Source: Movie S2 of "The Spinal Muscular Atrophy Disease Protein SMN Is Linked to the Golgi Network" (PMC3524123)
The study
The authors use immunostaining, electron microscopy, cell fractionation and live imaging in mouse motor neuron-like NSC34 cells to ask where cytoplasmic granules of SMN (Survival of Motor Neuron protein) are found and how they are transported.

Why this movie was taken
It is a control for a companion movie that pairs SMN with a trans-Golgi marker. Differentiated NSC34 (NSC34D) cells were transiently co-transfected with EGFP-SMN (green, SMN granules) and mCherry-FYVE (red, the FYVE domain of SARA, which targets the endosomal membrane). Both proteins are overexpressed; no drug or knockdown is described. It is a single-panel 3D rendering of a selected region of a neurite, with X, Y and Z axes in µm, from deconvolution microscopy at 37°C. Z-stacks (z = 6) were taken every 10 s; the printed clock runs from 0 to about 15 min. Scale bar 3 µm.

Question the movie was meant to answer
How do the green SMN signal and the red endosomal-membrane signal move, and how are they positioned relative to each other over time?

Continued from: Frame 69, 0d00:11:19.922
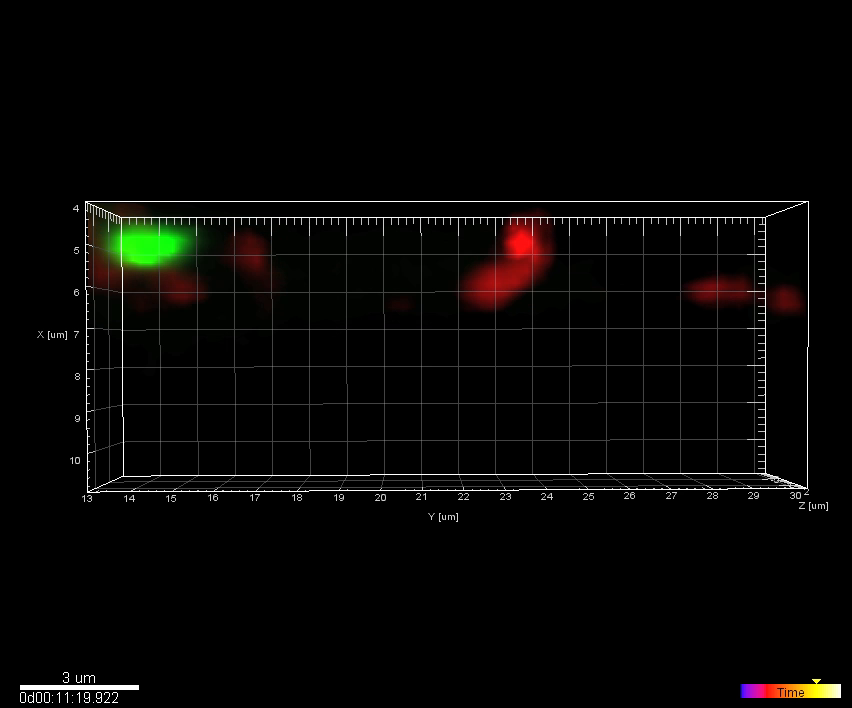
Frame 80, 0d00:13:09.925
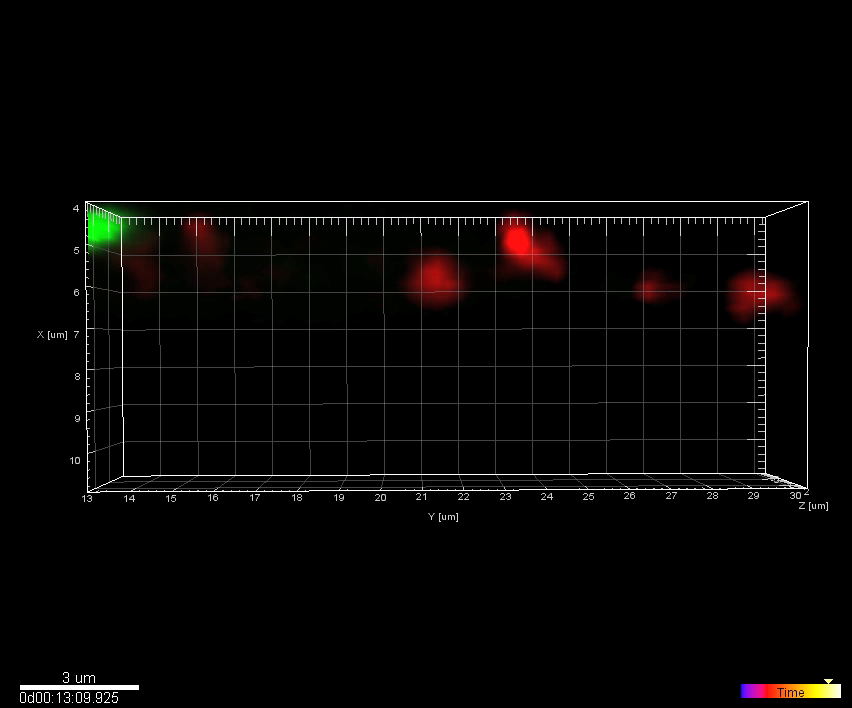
The SMN body is leaving the imaged region, and most endosomes are creeping the same way, so a shared drag on the neurite's contents remains at least as likely as one endosome towing SMN. SMN hardly moves until 11:40; its trailing edge then travels about 1.6 µm in 90 s, roughly 0.02 µm/s, and the body is cut off by the region's boundary at 13:10. The flank membrane and trailing neighbour follow the same way but cover only about 1 µm, so SMN draws ahead of both. That argues against rigid attachment to either. The distant cluster and a far-end endosome also advance more than 1 µm, while the brightest endosome stays put along the neurite, probably anchored. Separate motors working in the same direction would look similar.

FYVE signal on SMN's leading side brightens at 12:00 to 12:20, is weak by 12:30 and gone by 12:50, yet SMN continues, so that membrane is not needed as a detectable carrier.

The distant cluster pulls off the brightest endosome by 12:20, rounds up and ends about 2 µm away, centre to centre. That weakens the earlier suggestion of partial fusion: lasting tethering fits better, though fission after partial fusion remains possible.

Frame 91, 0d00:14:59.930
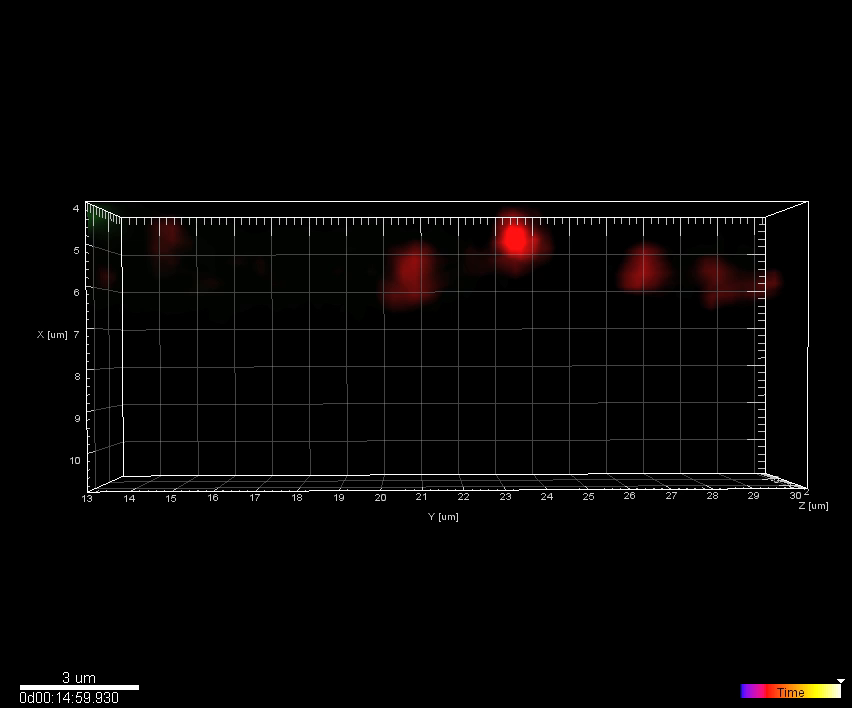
The SMN body finishes leaving the imaged region. Its visible remnant lingers at the boundary for about a minute from 13:20, then leaves only a faint trace by 15:00, so its fading is most likely exit rather than loss of SMN. The trailing endosome creeps about 0.8 µm the same way and the distant cluster about 0.5 µm, while the brightest endosome still holds its place. That keeps a shared slow drag plausible, though motors pulling separately would look alike.

The distant cluster and the brightest endosome are not fully parted: a thin FYVE strand spans the space between them at 14:20 and has retracted to a short lobe on the brightest endosome by 14:40. A tether or tubule would fit, as would a small endosome passing. A broad FYVE-bright body also shows beside the cluster at the region's edge at 13:50 only, and another at the far end at 14:30, probably fast passers-by.

The far-end endosomes remodel quickly. The inner one brightens and elongates toward the outer one as that dims at 13:20 to 13:30, the two form a continuous chain by 13:40, it thins to a bridge by 14:20, and two rounded bodies stand clear by 14:40. Brief fusion followed by fission fits well, but overlapping membranes parting remains possible.

Across the movie, endosomes mostly stretch, meet and part without SMN, and their contacts with it usually break. A few faint membranes moved alongside it, so loose association cannot be excluded, but stable co-transport on FYVE-positive endosomes is not supported for this one SMN body.

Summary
SMN, which helps assemble snRNPs and in other neuronal studies travels with RNA, shares this neurite with early endosomes, whose PI3P recruits mCherry-FYVE. One large EGFP-SMN body, possibly a granule cluster or an overexpression product, begins against endosomal membrane, while most endosomes carry no detectable SMN. Contacts soon change: the endosome at its side stretches by 1:40, then parts by 4:10 while SMN stays nearly still. SMN instead creeps, with bursts around 6:40–7:20, 11:00–11:20 and 11:40–13:10, covers at least 5 µm along the neurite, and has almost left the region by 15:00. Some faint membrane moves beside it. The endosomes stretch, separate and approach one another, probably pulled by motors on microtubules. The distant cluster reaches the brightest endosome by 1:40, compacts beside it, then pulls away by 12:20. The brightest endosome barely moves along the neurite and is probably anchored.

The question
SMN and endosomal membrane mostly occupy separate structures that touch, part and move on different schedules. At 0:00 and 1:40 membrane abuts SMN with only partial overlap. By 4:10 the neighbouring endosome leaves without SMN, and at 9:20 SMN has moved on with little FYVE signal inside it. Loss of leading-side overlap at 7:00, 11:10 and 12:50 does not stop SMN. Against complete independence, flanking and trailing membrane moves with SMN at 6:40–7:20 and again later, though SMN draws ahead of both as it leaves. The movie answers partly: it argues against stable co-transport on FYVE-positive endosomes, but one SMN body, 10 s sampling and limited depth resolution cannot exclude brief or weak association. Nor does it test other membranes: elsewhere, RNA granules associate with late endosomes [PMC6333918] and ride on lysosomes [PMC6890474], which a PI3P marker may largely miss.

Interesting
First, SMN, nearby membrane and the distant cluster share a net direction, moving roughly 5–7 µm past a nearly fixed endosome. SMN's fastest sustained stretch here, about 0.03 µm/s, is far below the roughly 2.3 µm/s of tagged SMN granules in cultured motor axons [PMC2867961]. Slow cytoplasmic flow, a shared tether or similarly biased motors could explain it. I am fairly sure of the direction, but unsure of the cause because endosome identities are uncertain. Tracking inert particles and mitochondria, with kinesin or dynein inhibition, would separate these.

Second, the brightest endosome may be an anchored docking site, since the cluster stays beside it for about 10 minutes and then leaves, with a thin strand briefly spanning the space between them at 14:20. Anchoring is likely; functional docking is a guess. Photoactivating one endosome would test membrane exchange, and microtubule or actin disruption would test anchoring.

Third, the SMN body stays about 2 µm long but thins from about 1.6 to 1.0 µm across by 9:20, much of it before 6:40. Granule rearrangement or confinement could do this, but the imaged depth is only slightly more than 2 µm, so tilting or slipping out of it could too. Bleaching that dims its edges may contribute, since SMN's core is too bright on the display to show loss of signal. Deeper stacks, endogenously tagged SMN, super-resolution imaging and FRAP could distinguish these and check for overexpression effects.

